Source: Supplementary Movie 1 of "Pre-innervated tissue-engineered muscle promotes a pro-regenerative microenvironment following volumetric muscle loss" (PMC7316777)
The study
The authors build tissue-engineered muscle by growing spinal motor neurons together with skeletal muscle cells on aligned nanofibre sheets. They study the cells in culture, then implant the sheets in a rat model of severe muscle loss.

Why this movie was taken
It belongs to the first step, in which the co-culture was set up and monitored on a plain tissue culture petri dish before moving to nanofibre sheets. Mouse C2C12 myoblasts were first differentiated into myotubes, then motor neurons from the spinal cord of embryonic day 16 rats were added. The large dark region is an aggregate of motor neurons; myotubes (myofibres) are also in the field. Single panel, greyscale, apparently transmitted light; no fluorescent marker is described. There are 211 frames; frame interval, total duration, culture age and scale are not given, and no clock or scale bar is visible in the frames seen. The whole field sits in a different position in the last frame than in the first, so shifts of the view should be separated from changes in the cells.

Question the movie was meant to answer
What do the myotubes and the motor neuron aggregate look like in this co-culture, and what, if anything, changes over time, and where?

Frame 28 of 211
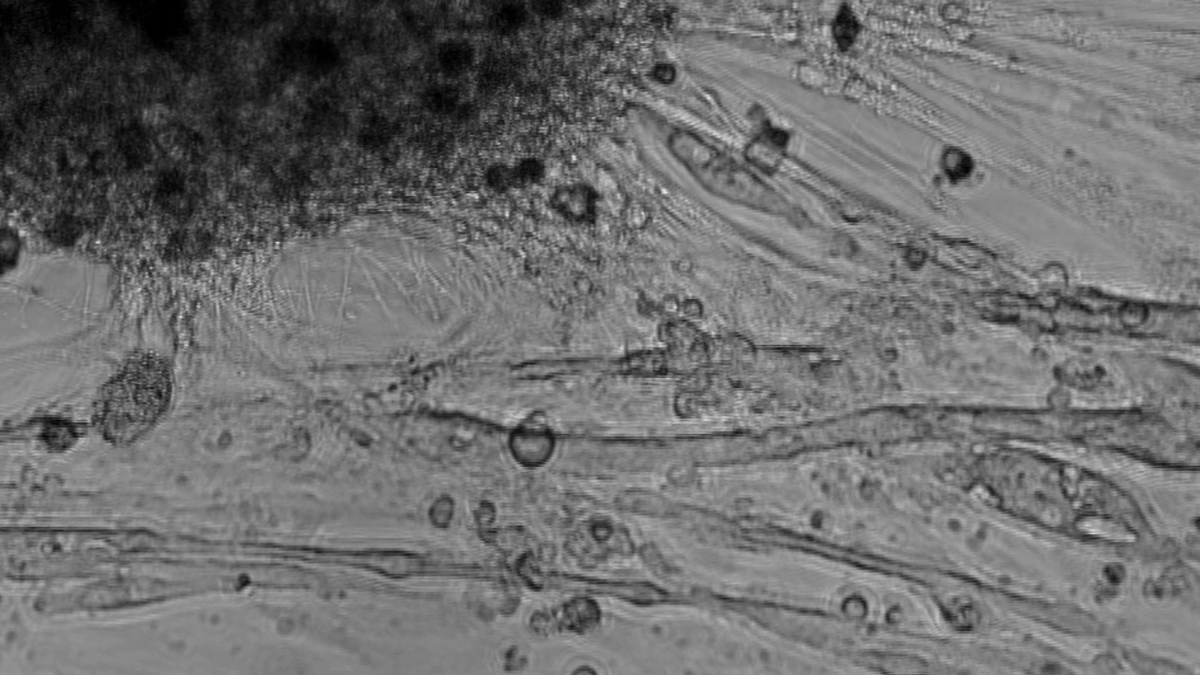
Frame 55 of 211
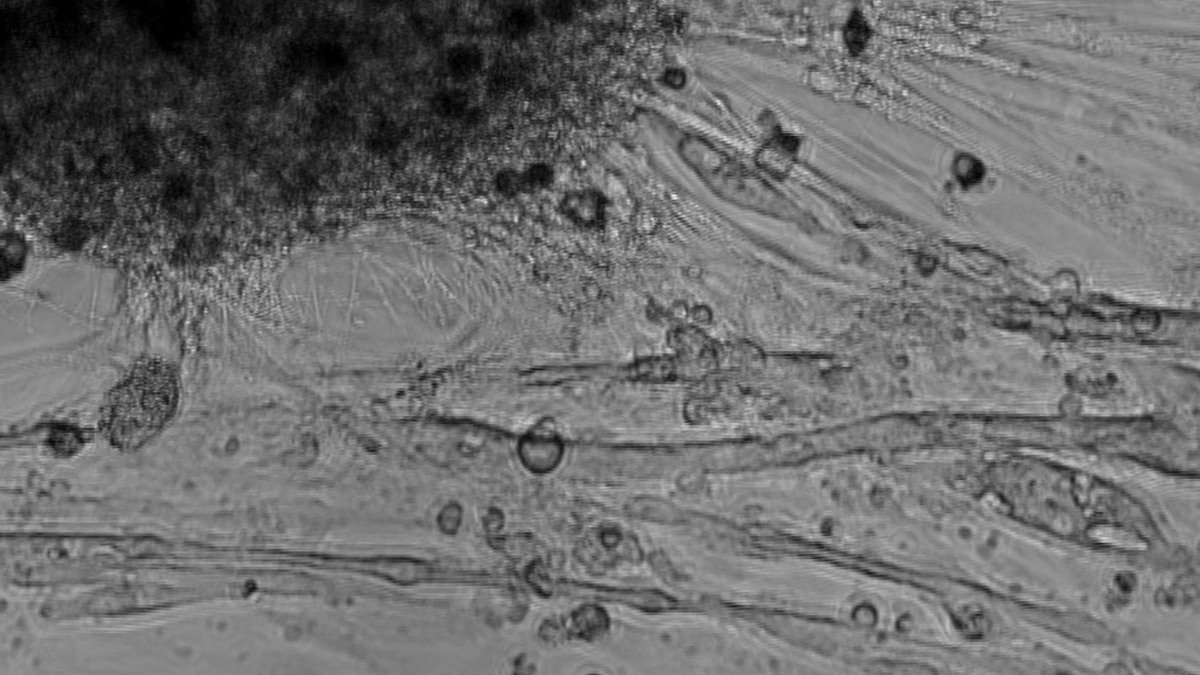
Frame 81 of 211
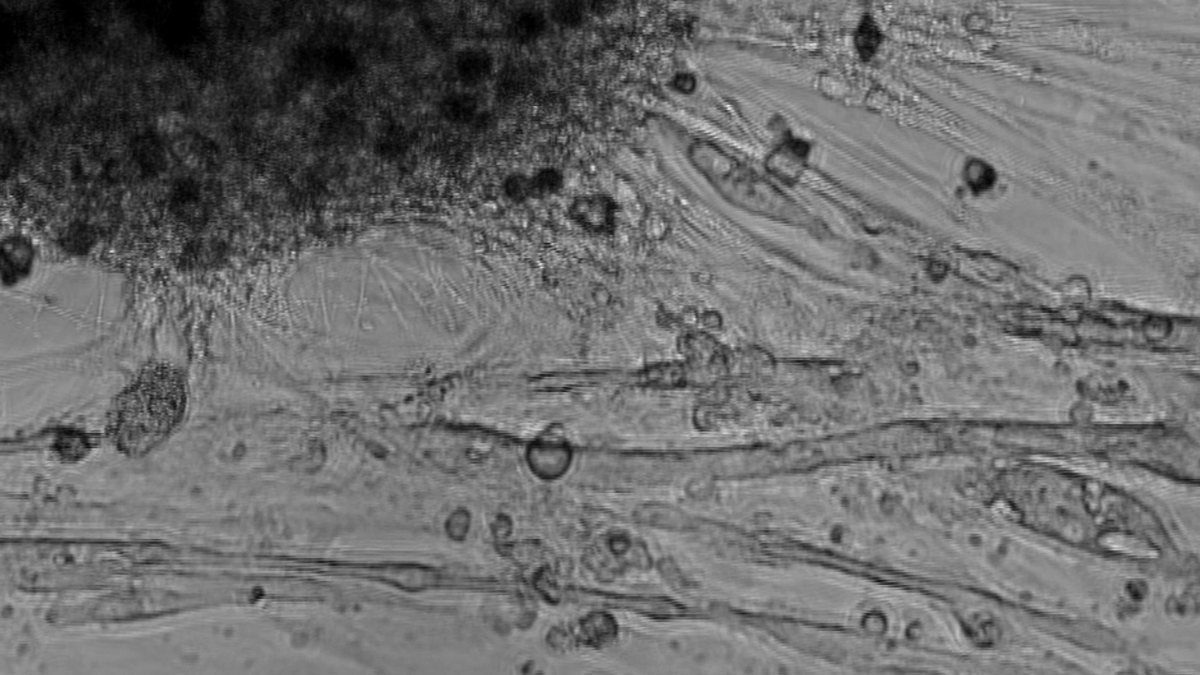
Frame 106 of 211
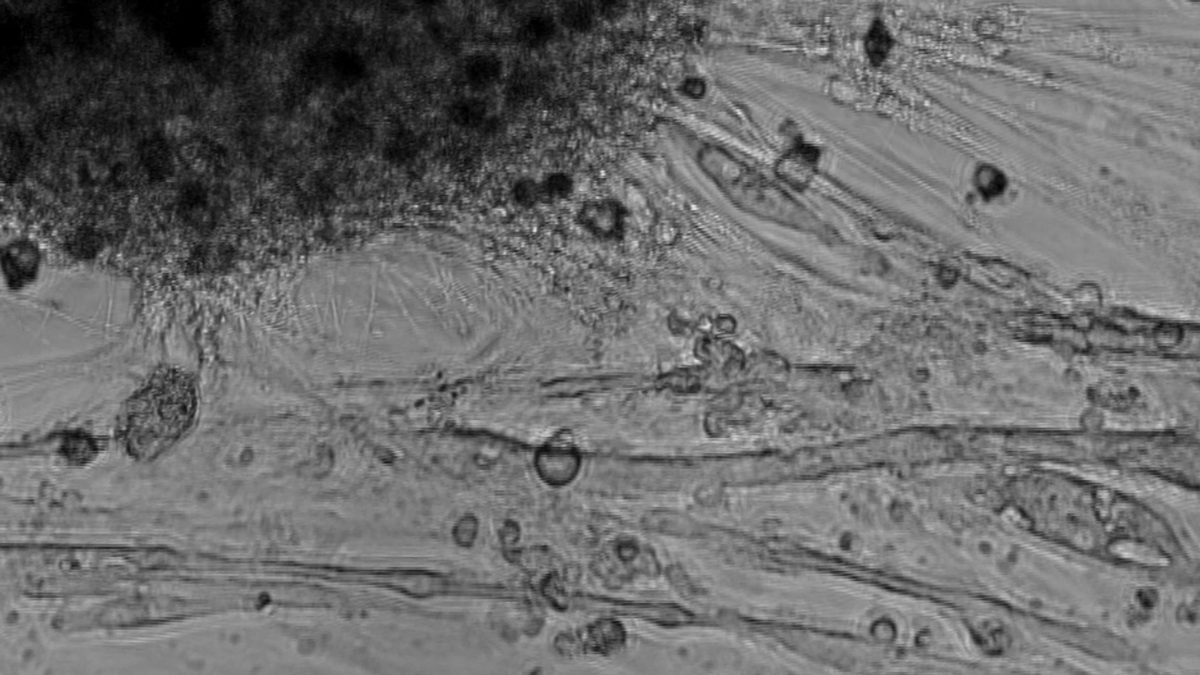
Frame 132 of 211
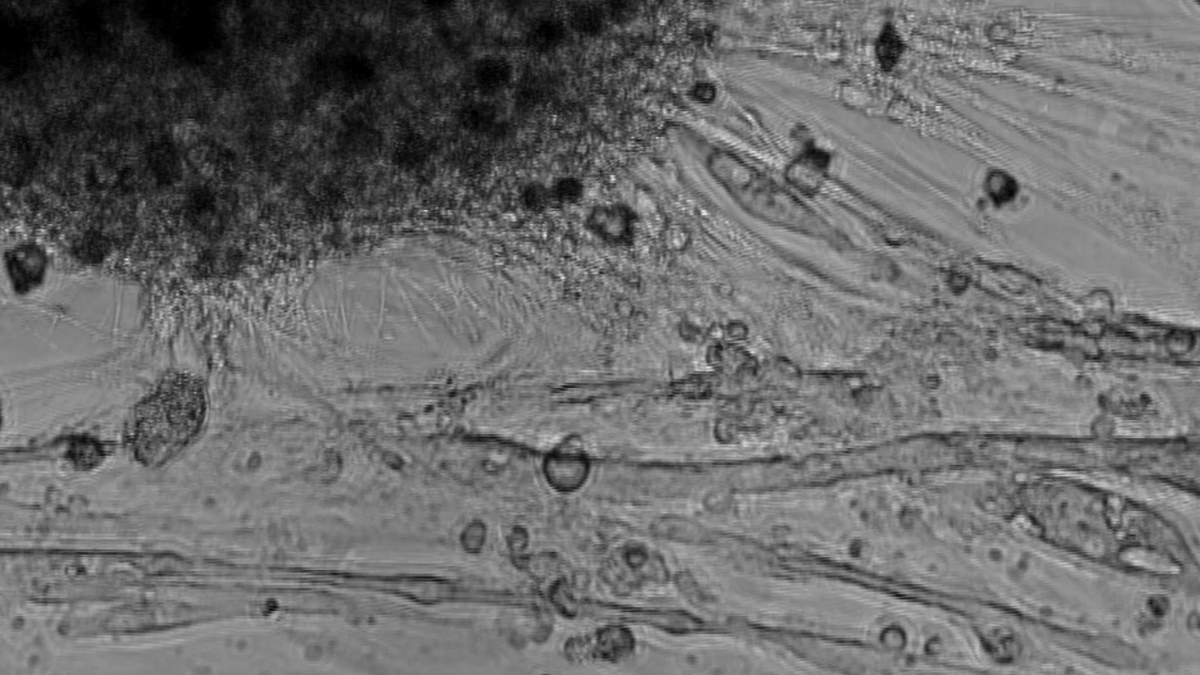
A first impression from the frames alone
The contracting myotube repeatedly stretches the neuron-rich tissue tied to it. Seen: the oval body, lower stalk and adjacent aggregate margin move in step with each contraction and by less, the margin about a quarter as far as the round bodies. A fine line runs from the stalk-side end of the fibre toward the oval body, and a further strand joins the oval body to a smaller dark body beyond it, so these parts look strung on one cable. Established: axons can respond to tension by growing or by stabilising. Inference: muscle activity could load neurites mechanically here, a muscle-to-nerve signal that needs no synapse. The load-bearing material may instead be glia, fibroblasts or matrix.

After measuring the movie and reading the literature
A twitching muscle fibre tugs neighbouring nerve tissue
In all seven twitches of one thin muscle fibre in one dish, the fibre drags a small body on a stalk and, more weakly, the edge of the nerve-cell clump towards it; the stalk mostly tilts rather than stretches, and whether nerve fibres carry the pull cannot be seen.

A thin myotube in this co-culture shortens seven times. Does it pull on the neuron-rich tissue beside it, and stretch it? The tests that would identify the load-bearing tissue, namely cutting, staining and blocking contraction, cannot be run on a movie.

The view drifts, but still landmarks show a smooth pan, rotation and 3.8% magnification. Once removed, two rest periods differ by 0.08 px at the median. In 7 of 7 contractions the round bodies move towards the fibre's fixed right end, and the oval body, lower stalk and aggregate margin follow. In the largest these move 11.5, 6.2, 5.5 and 1.1-2.2 px; loose bodies and neighbouring fibres stay still. The first reader's observation is right, although the margin moves 10-19% as far as the round bodies, not a quarter.

Gauge lengths show what the tissue undergoes. The fibre shortens only between the round bodies and its right anchorage, by about 4%; its left part is pulled along. Separation of oval body and line changes by only 0.2%, although the ground between moves about half as far. That favours a stiff strand above a better anchored layer. Against it, the strand could not be traced across the gap, a broad band moves too, and the small dark body beyond the oval moves more upwards than along the supposed cable, and rises sooner. A sheet must share the load, and may carry all of it.

The stalk tilts by 2.5 degrees with little overall change in length; extension of about 4% occurs beyond the oval body. 'Stretches' should read 'drags and tilts'. Nor is the stalk shown to pull the aggregate: the margin moves least just where the stalk joins. The aggregate's slightly later rise and recovery fit a passive, viscous load. Fluid flow and a second contracting cell are unlikely, the latter not fully excluded.

Movie 2 gives a weak repeat: a myotube drags a crossing granular column by 1-2 half-resolution px, fading with distance; its identity is unknown.

The source paper cites the movies only for spontaneous contraction; Figs 2 and 3, the supplement text and the reviews do not measure this movement. The nearest paper opened, on a spinal cord-muscle bioactuator, measures pillars. That muscle force can act on motor neurons is known from Drosophila boutons, and imposed stretch promotes outgrowth.

Shown, in one culture, is towing of attached tissue by a twitching fibre, which is mechanically expected. That neurites carry the load, or respond, is untested.

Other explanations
1. Drift or focus artefact: excluded (<2%); corrected null 0.08 px, static bodies <=0.2 px.
2. Fluid movement by the contraction: unlikely (2%); loose round bodies do not move, attached tissue does.
3. A second contractile cell near the oval: about 6%. For: apparent 2.3% shortening from oval to the ground at x~235, and the small dark body's early rise and upward movement. Against: ground-to-line lengthens 2%, the oval-to-line total is unchanged, and all parts keep zero lag.
4. Load borne wholly by a diffuse sheet of glia, fibroblasts, flat myoblasts or matrix: about 37%, not excluded. For: broad moving band, smooth decay into the aggregate, margin moving most away from the stalk. Against: local maximum at oval and upper stalk. The authors report minimal glia in their motor neuron cultures.
5. The aggregate moving by itself: <2%; it moves least and later.

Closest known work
Nearest opened: PMC7190368 (passages): spinal cord segment on contracting 3D muscle; contraction is measured from pillars; passages seen do not report displacement of the neural tissue. Same kinds of tissue, no towing map. New here is only the measured towing field in one flat culture.
PMC10250368 (passages): Drosophila muscle contraction mechanically promotes motor neuron bouton formation; a real nerve response to muscle force, by proposed confinement, not towing.
PMC7599749 (passages): rat spinal explants with human myotubes; contraction frequency.
PMC7064368 (passages): 3D neuron-muscle bioactuator; pillar force in passages seen.
PMC7824691 (passages): 10-20% cyclic stretch imposed on nerves increases DRG outgrowth; larger than here. It cites Paulus 2009 (muscle contractions guide Rohon-Beard axons), which I could not find to open.
PMC7793818, PMC4547500, PMC7190353: listings only; stretch responses of neurons or axons.
Searches covered titles and abstracts of open papers only.

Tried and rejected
Whole-frame phase correlation failed after about frame 175; replaced by landmark fits. Tracks referred to three upper-right landmarks mixed zoom with motion. Blob715 was lost near the image edge. Matches in the gap x 230-290, y 330-370 were partly unreliable (12 and -12 px) and discarded, so the strand could not be followed. Lag between fibre and oval was not resolvable. The reader's 'stretches', for the stalk, and the stalk as main route to the aggregate were rejected on gauge lengths and margin displacements. Physical scale, speed and force cannot be given.

